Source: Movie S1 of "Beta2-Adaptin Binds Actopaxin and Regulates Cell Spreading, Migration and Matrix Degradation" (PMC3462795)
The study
The authors work on β2-adaptin, a subunit of the AP-2 complex used in clathrin-mediated endocytosis, and test by siRNA knockdown whether it has a role in how cultured human cells adhere to extracellular matrix, spread and migrate.

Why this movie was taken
It is the control of a pair. U2OS human osteosarcoma cells treated with control (non-targeting) siRNA were seeded sparsely in complete medium on a collagen-coated dish (10 µg/ml collagen) and filmed live; a companion movie shows cells treated with β2-adaptin siRNA. It is a single grey-scale transmitted-light field (it looks like phase contrast) with a 10x/0.30 objective; there is no fluorescent marker. The caption gives one image every 2 min over 4 h, but the file has only about 80 frames, so the exact time per frame is uncertain. No clock or scale bar is visible in the first and last frames.

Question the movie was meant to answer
How do the shape, area and edges of control cells change over time after seeding on collagen, as a reference for the knockdown cells?

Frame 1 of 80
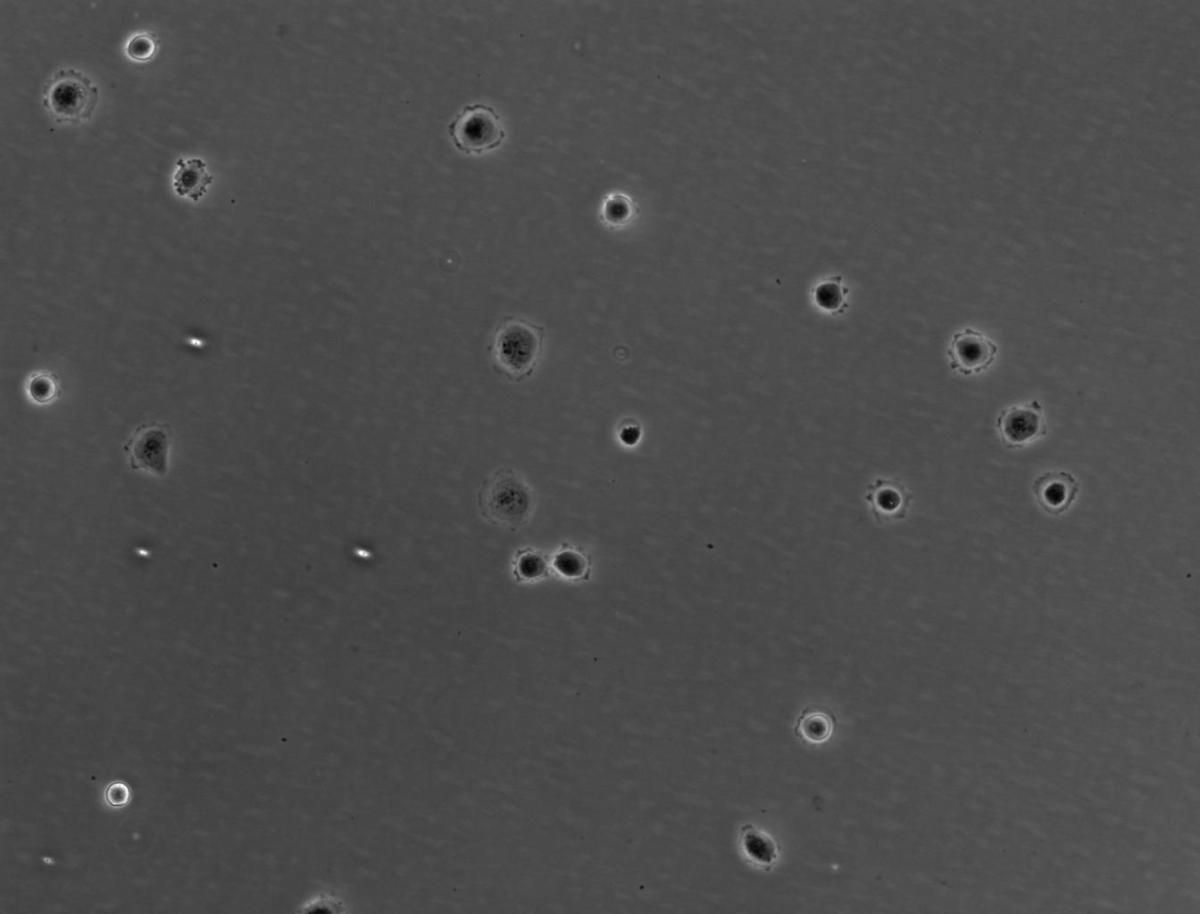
These U2OS osteosarcoma cells are attaching to collagen and beginning to convert from suspended spheres into flat, crawling cells. In adherent cells generally, collagen-binding integrins such as α2β1 grip the matrix and signal through FAK, Src and Rac to Arp2/3-driven actin polymerisation, which pushes out a thin lamellipodium; new adhesions then anchor it and actomyosin pulls against them. AP-2 gathers cargo, including some integrins, into clathrin-coated pits, so losing β2-adaptin could alter adhesion turnover and spreading. These control cells keep it and set the baseline.

The population is caught early and out of step. A few cells are still tall, refractile spheres with bright phase halos and little or no skirt, so they have barely begun to spread. Most have a thick, dark body ringed by a narrow lamella whose rim carries small dark projections, probably ruffles or blebs where the edge lifts off the collagen. The flattest cells have lost most of their halo and show a granular interior within a broad, faint margin. Spreading is largely isotropic, with few cells showing an obvious front and rear, and most cells are isolated, so contact with neighbours should constrain them little. Differences in landing time probably explain part of this spread of stages.

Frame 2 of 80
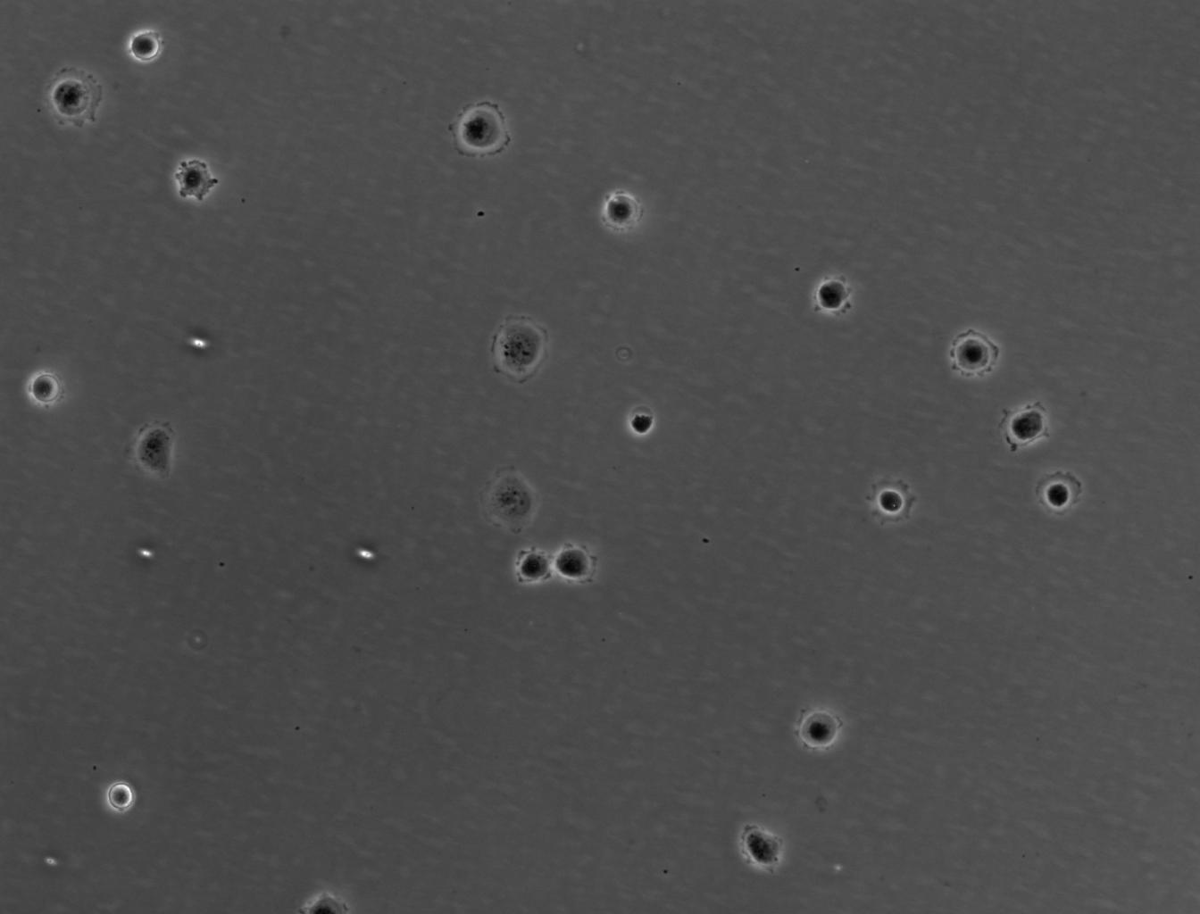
The cells keep spreading, and their edges remodel faster than their footprints grow. The clearest advance is in the isolated cell low in the field. Its bright, nested rings give way to a darker central body inside a wider pale lamella, so a tall sphere is probably lowering its cortex and moving cytoplasm outward as the margin gains adhesion.

Around most other cells the total area barely changes, but the dark rim projections rearrange. One cell in the cluster on the right loses a prominent knob on one side and gains one on the opposite side. This turnover suggests transient ruffles or blebs, formed where protrusion outruns anchorage and then withdrawn, rather than fixed spikes.

A small, skirtless cell near the centre shifts by about half its diameter, well beyond the slight displacement shared by the whole field. It carries a clear cap on one side, possibly a bleb or early protrusion. Weak attachment and passive rolling could explain its movement as well as crawling.

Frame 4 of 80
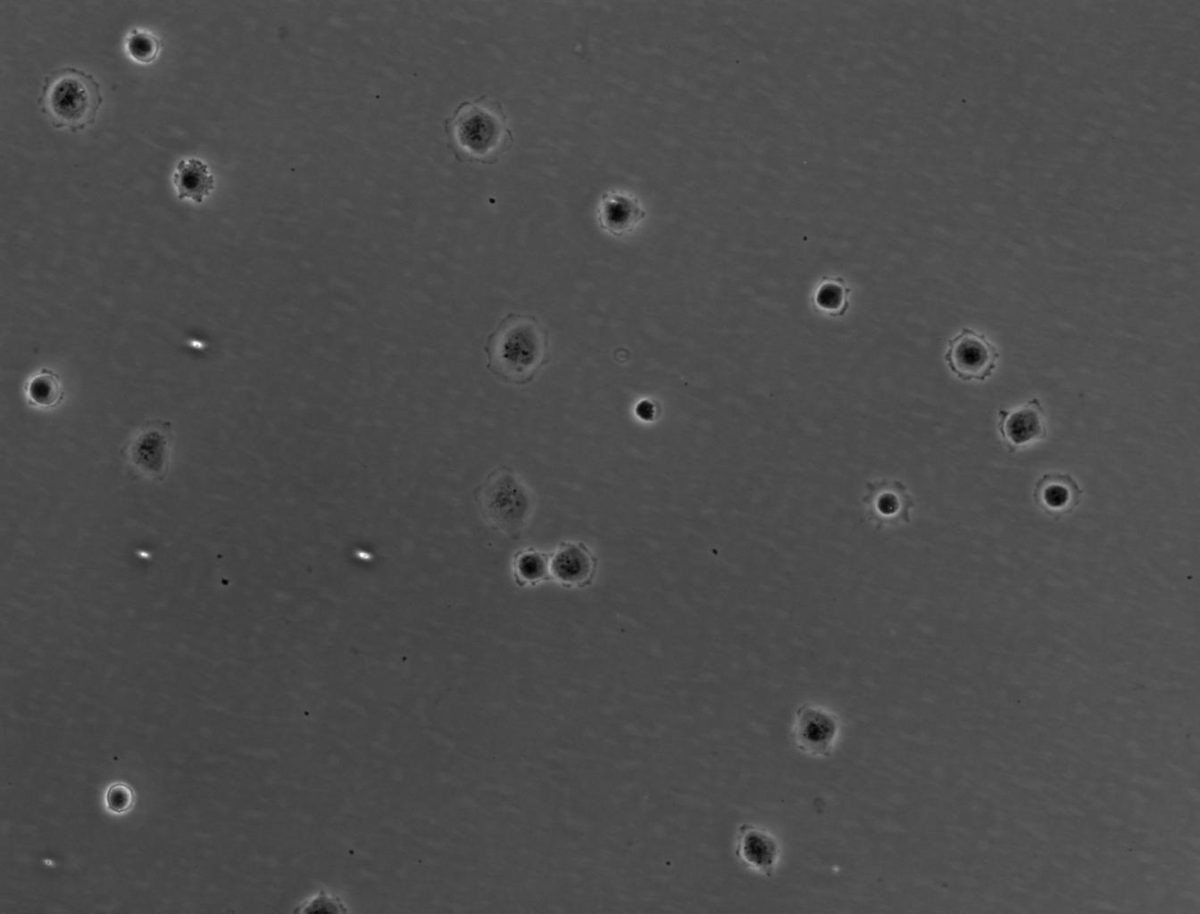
Several cells are now flattening from the body outward, while their thin margins advance only modestly. The upper-central cell loses most of its bright inner ring, its dark body becomes granular and its pale lamella widens all round. The isolated cell low in the field and the right-hand member of the touching pair change similarly. Thinning brings vesicles and organelles into view, probably as the cortex relaxes and adhesions let the lamella draw the cell top down.

Extending a skirt and lowering the body are only loosely coupled. The small-bodied cell in the right-hand cluster already has a broad, scalloped lamella, yet its centre stays compact and haloed. The bright sphere near the lower left has barely begun.

The small skirtless cell keeps drifting, and its clear cap swings about a quarter turn around its body. This could be a bleb travelling around the cortex or the whole cell rolling; either fits weak anchorage better than polarised crawling.

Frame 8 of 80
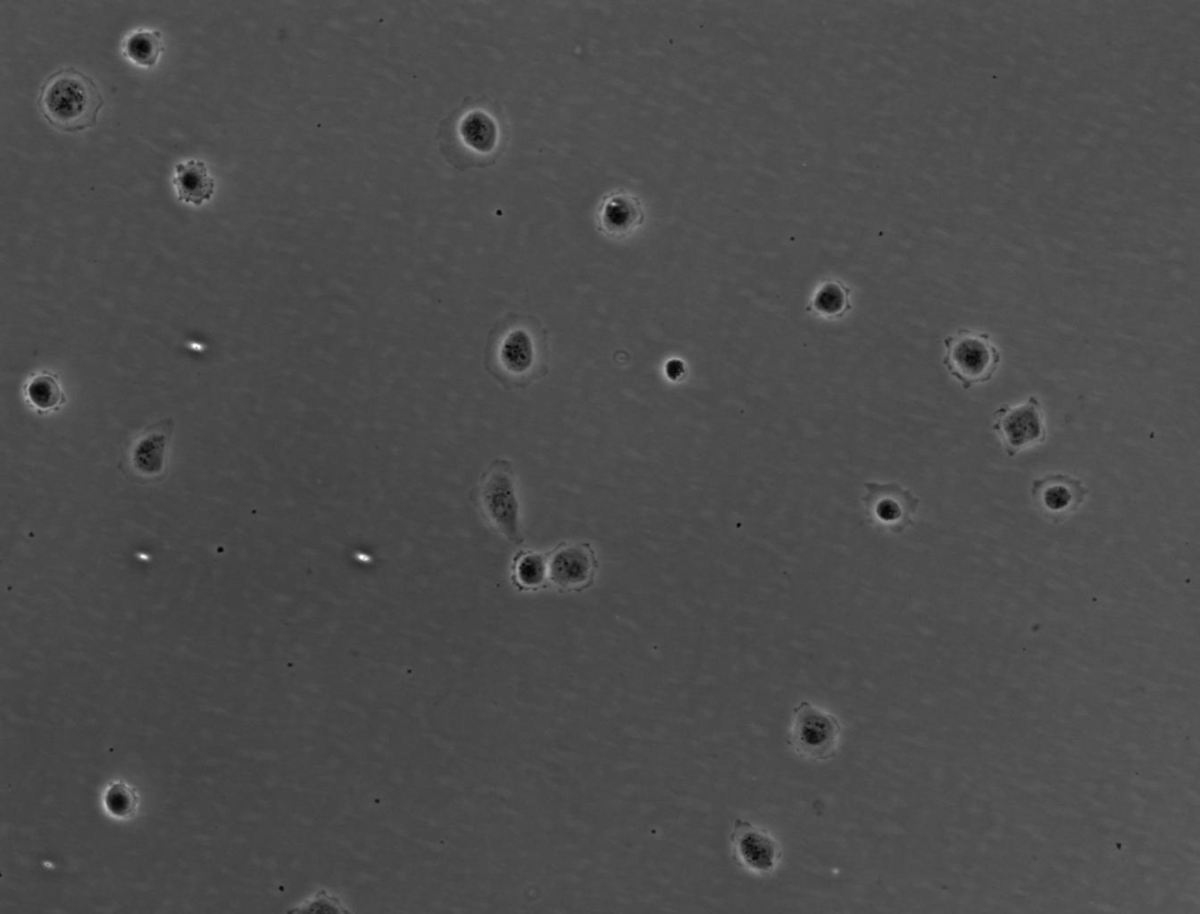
The best-spread cells are leaving isotropic spreading and beginning to break symmetry. The flat cell above the touching pair elongates steadily into a spindle, with a broad end facing away and a tapered end reaching almost to its neighbours. Protrusion is probably becoming confined to the broad end while actomyosin narrows the flanks, though this is not yet sustained migration.

The upper-central and central cells gather their bodies into compact, haloed ovals while keeping broad, faint lamellae, so the flattening I described in the upper one was not one-way. Its body now lies off-centre, with more lamella on one side. Contraction around the nucleus against an anchored margin could explain this.

Later starters are catching up: the lower-left sphere dims, widens and sprouts small rim projections, and the topmost cell on the left also dims and widens. The compact cell right of centre only rearranges the rim projections it already had.

The small skirtless cell moves about two body widths, alongside a nearby loose speck drifting in a similar direction. This favours passive transport over crawling.

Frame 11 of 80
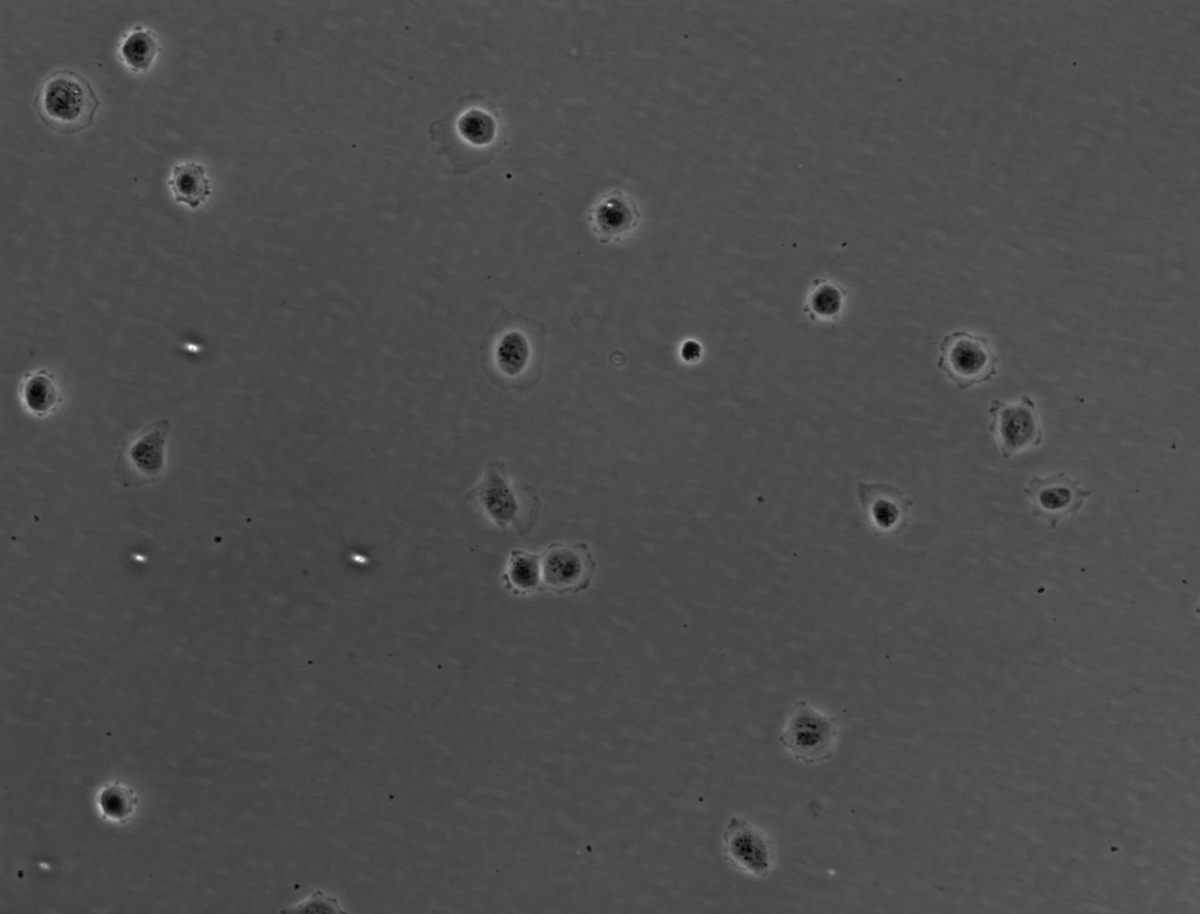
The spindle cell above the touching pair abandons its axis, so the polarity I described was provisional. A broad, thin lamella first opens along its right flank while the tail persists. The tail then shortens into the body, leaving a wider cell with a clearer gap to its neighbours. Local Rac-driven actin assembly probably opened the flank, and tail adhesions then released under actomyosin tension. Contact with the pair might have redirected protrusion, but spontaneous switching fits equally well.

Asymmetry also grows elsewhere. The upper-central cell draws its lamella into an angular sheet on the lower-left side while its body rounds up. The small-bodied cell left of the right-hand cluster smooths its scalloped margin into a pointed corner opposite its body, suggesting that a few anchored sites now bear the tension. Its right-hand neighbour instead loses its body halo and flattens, keeping a spiky rim.

The skirtless cell keeps drifting up and right, as nearby loose specks do, further supporting passive transport.

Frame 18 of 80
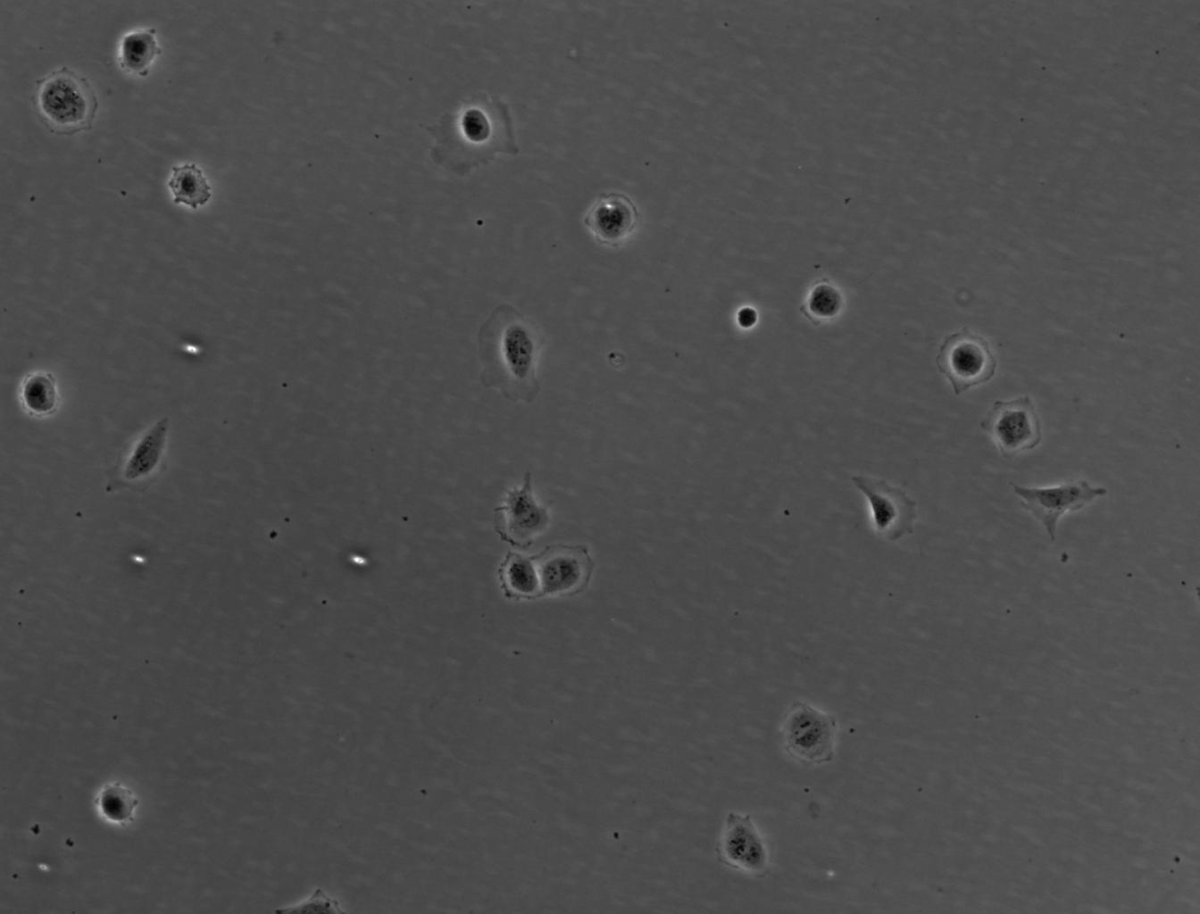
Tension between a few anchored sites is now reshaping the earliest spreaders, while most others stay round. The rightmost cell turns from a scalloped disc into a three-pointed star within the first few frames and then holds that form. Its edges bow inward between the points, as expected if actomyosin pulls unanchored margin in while adhesions, not visible here, hold the tips. Its neighbour to the left draws its corner into a long point late in the interval, and the far-left teardrop narrows into a spindle. Their bodies hardly travel, so elongation precedes net migration.

The cell above the touching pair again switches protrusion. Its right-flank lamella becomes a crescent and then withdraws, while dark ruffles appear on the left and lower rim and a thin tail remains above. It now almost reaches the pair, which weakens my suggestion of contact-driven redirection.

The upper-central and central cells instead extend broad, faint lamellae, showing that control cells reach different shapes. The skirtless cell still drifts without spreading.

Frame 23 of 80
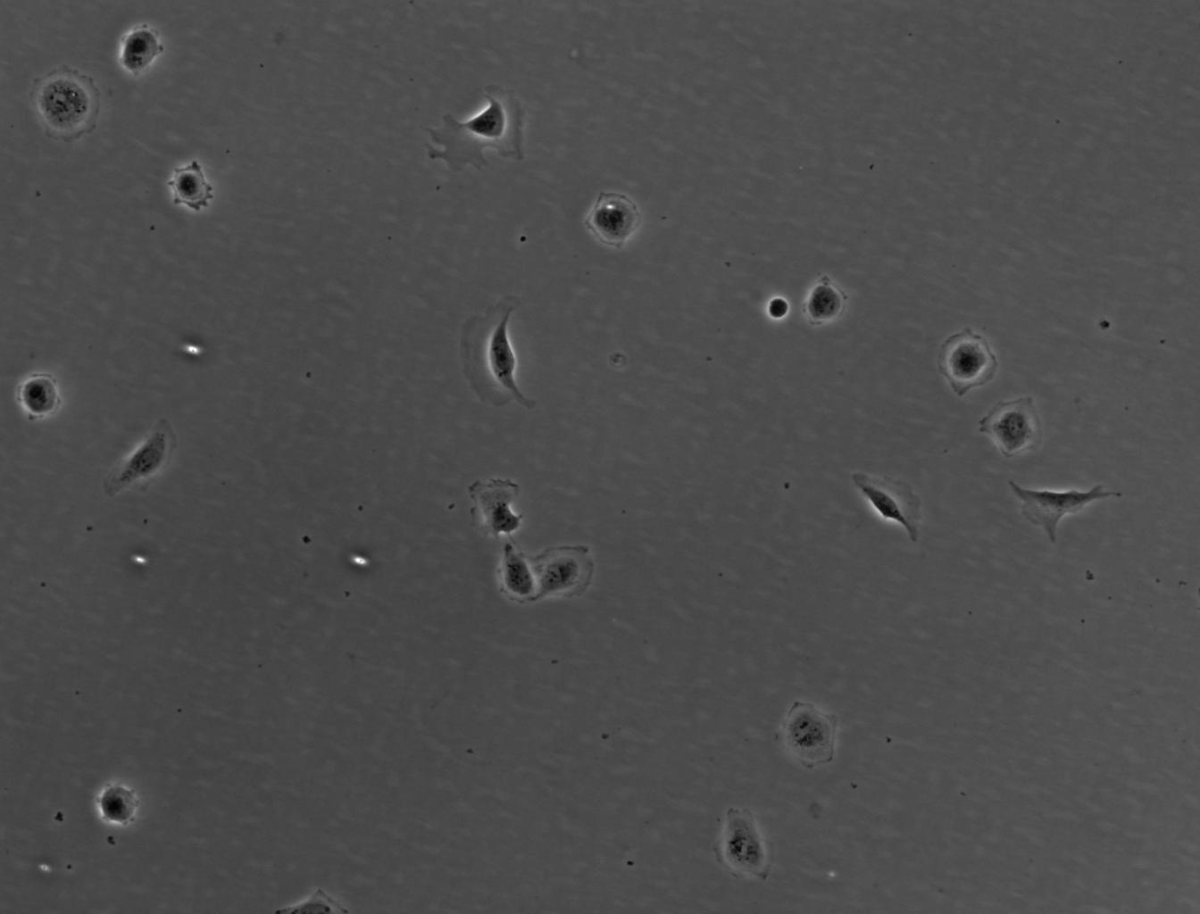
Front-rear polarity is now emerging by loss of the rear as much as by growth of a front. The central cell first draws in its right flank, pulling that edge into a concave arc with two tapered ends, while its left lamella spreads into a broad crescent. The body then shifts slightly toward the crescent. Actomyosin contraction probably released adhesions along the right flank, while Rac- and Arp2/3-driven protrusion continued opposite. The upper-central cell undergoes a related change: its upper-left margin hollows, its body becomes triangular, and its remaining lamella becomes lobed.

The cell above the touching pair loses its upper tail and pushes a ruffled sheet up and left, leaving its compact body near the pair. Its footprint shifts that way, the clearest net displacement of an attached cell here. The teardrop in the right-hand cluster stretches into a two-ended spindle.

Most rounder cells change little, so polarisation remains asynchronous. The skirtless cell drifts close to a neighbour, still without spreading.

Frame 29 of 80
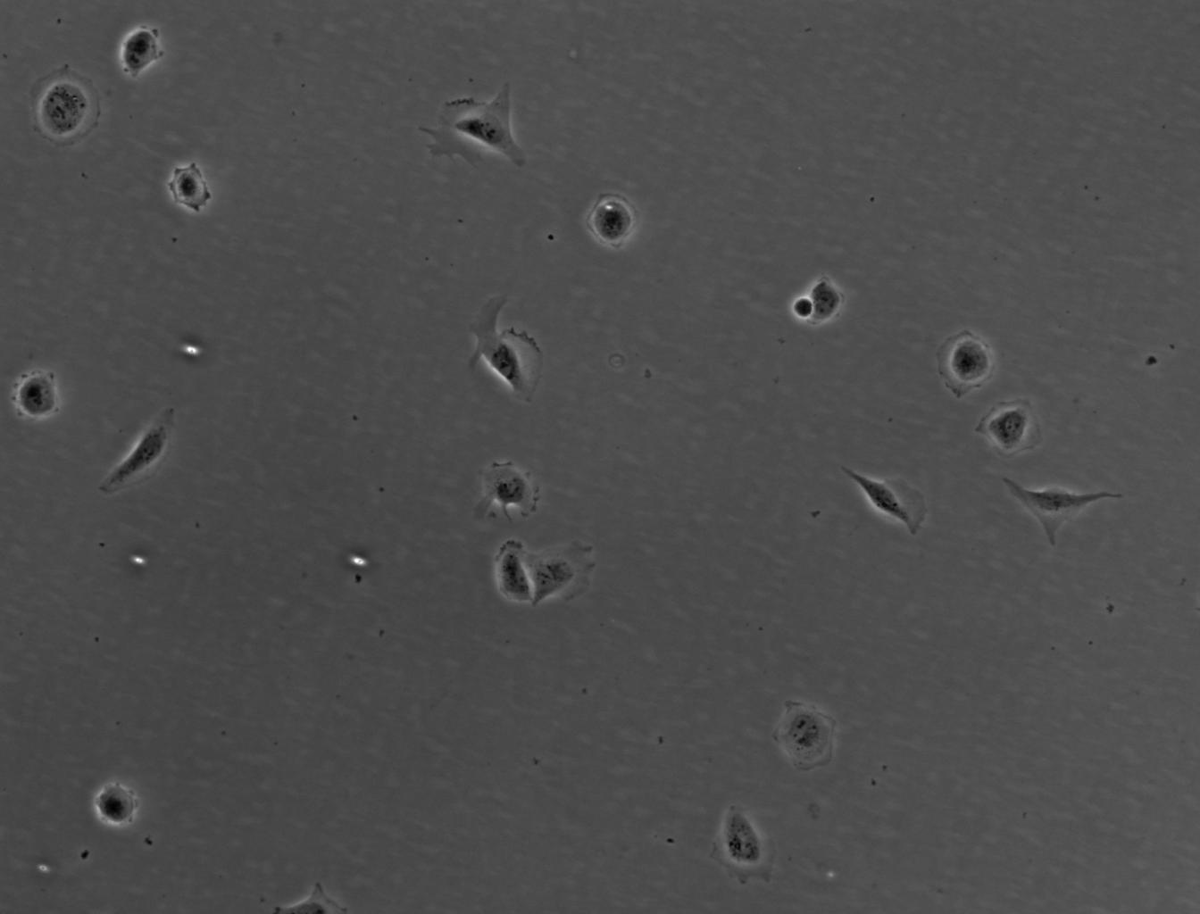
Polarity in these control cells is reversible: the two cells I described as polarising both protrude again from edges they had just hollowed, so those fronts and rears were provisional. The central cell first bulges from its concave right flank, then opens a fan there that becomes broad and ruffled. Meanwhile its left lamella shrinks to a tail and the lower-left edge tightens. Rac-driven actin assembly probably restarted on the right while contraction took over opposite. The upper-central cell refills its upper-left hollow late and quickly with a ruffle-edged sheet, and its body flattens as its right flank draws into points.

The cell above the touching pair moves further from it, with ruffles over its upper and right rim and thin strands trailing below, probably retraction fibres at lingering adhesions. Front extension and rear release are now coupled there.

The skirtless cell meets its neighbour midway and stops drifting while loose specks keep moving, so it is either sticking or simply blocked. The rounder cells change little.

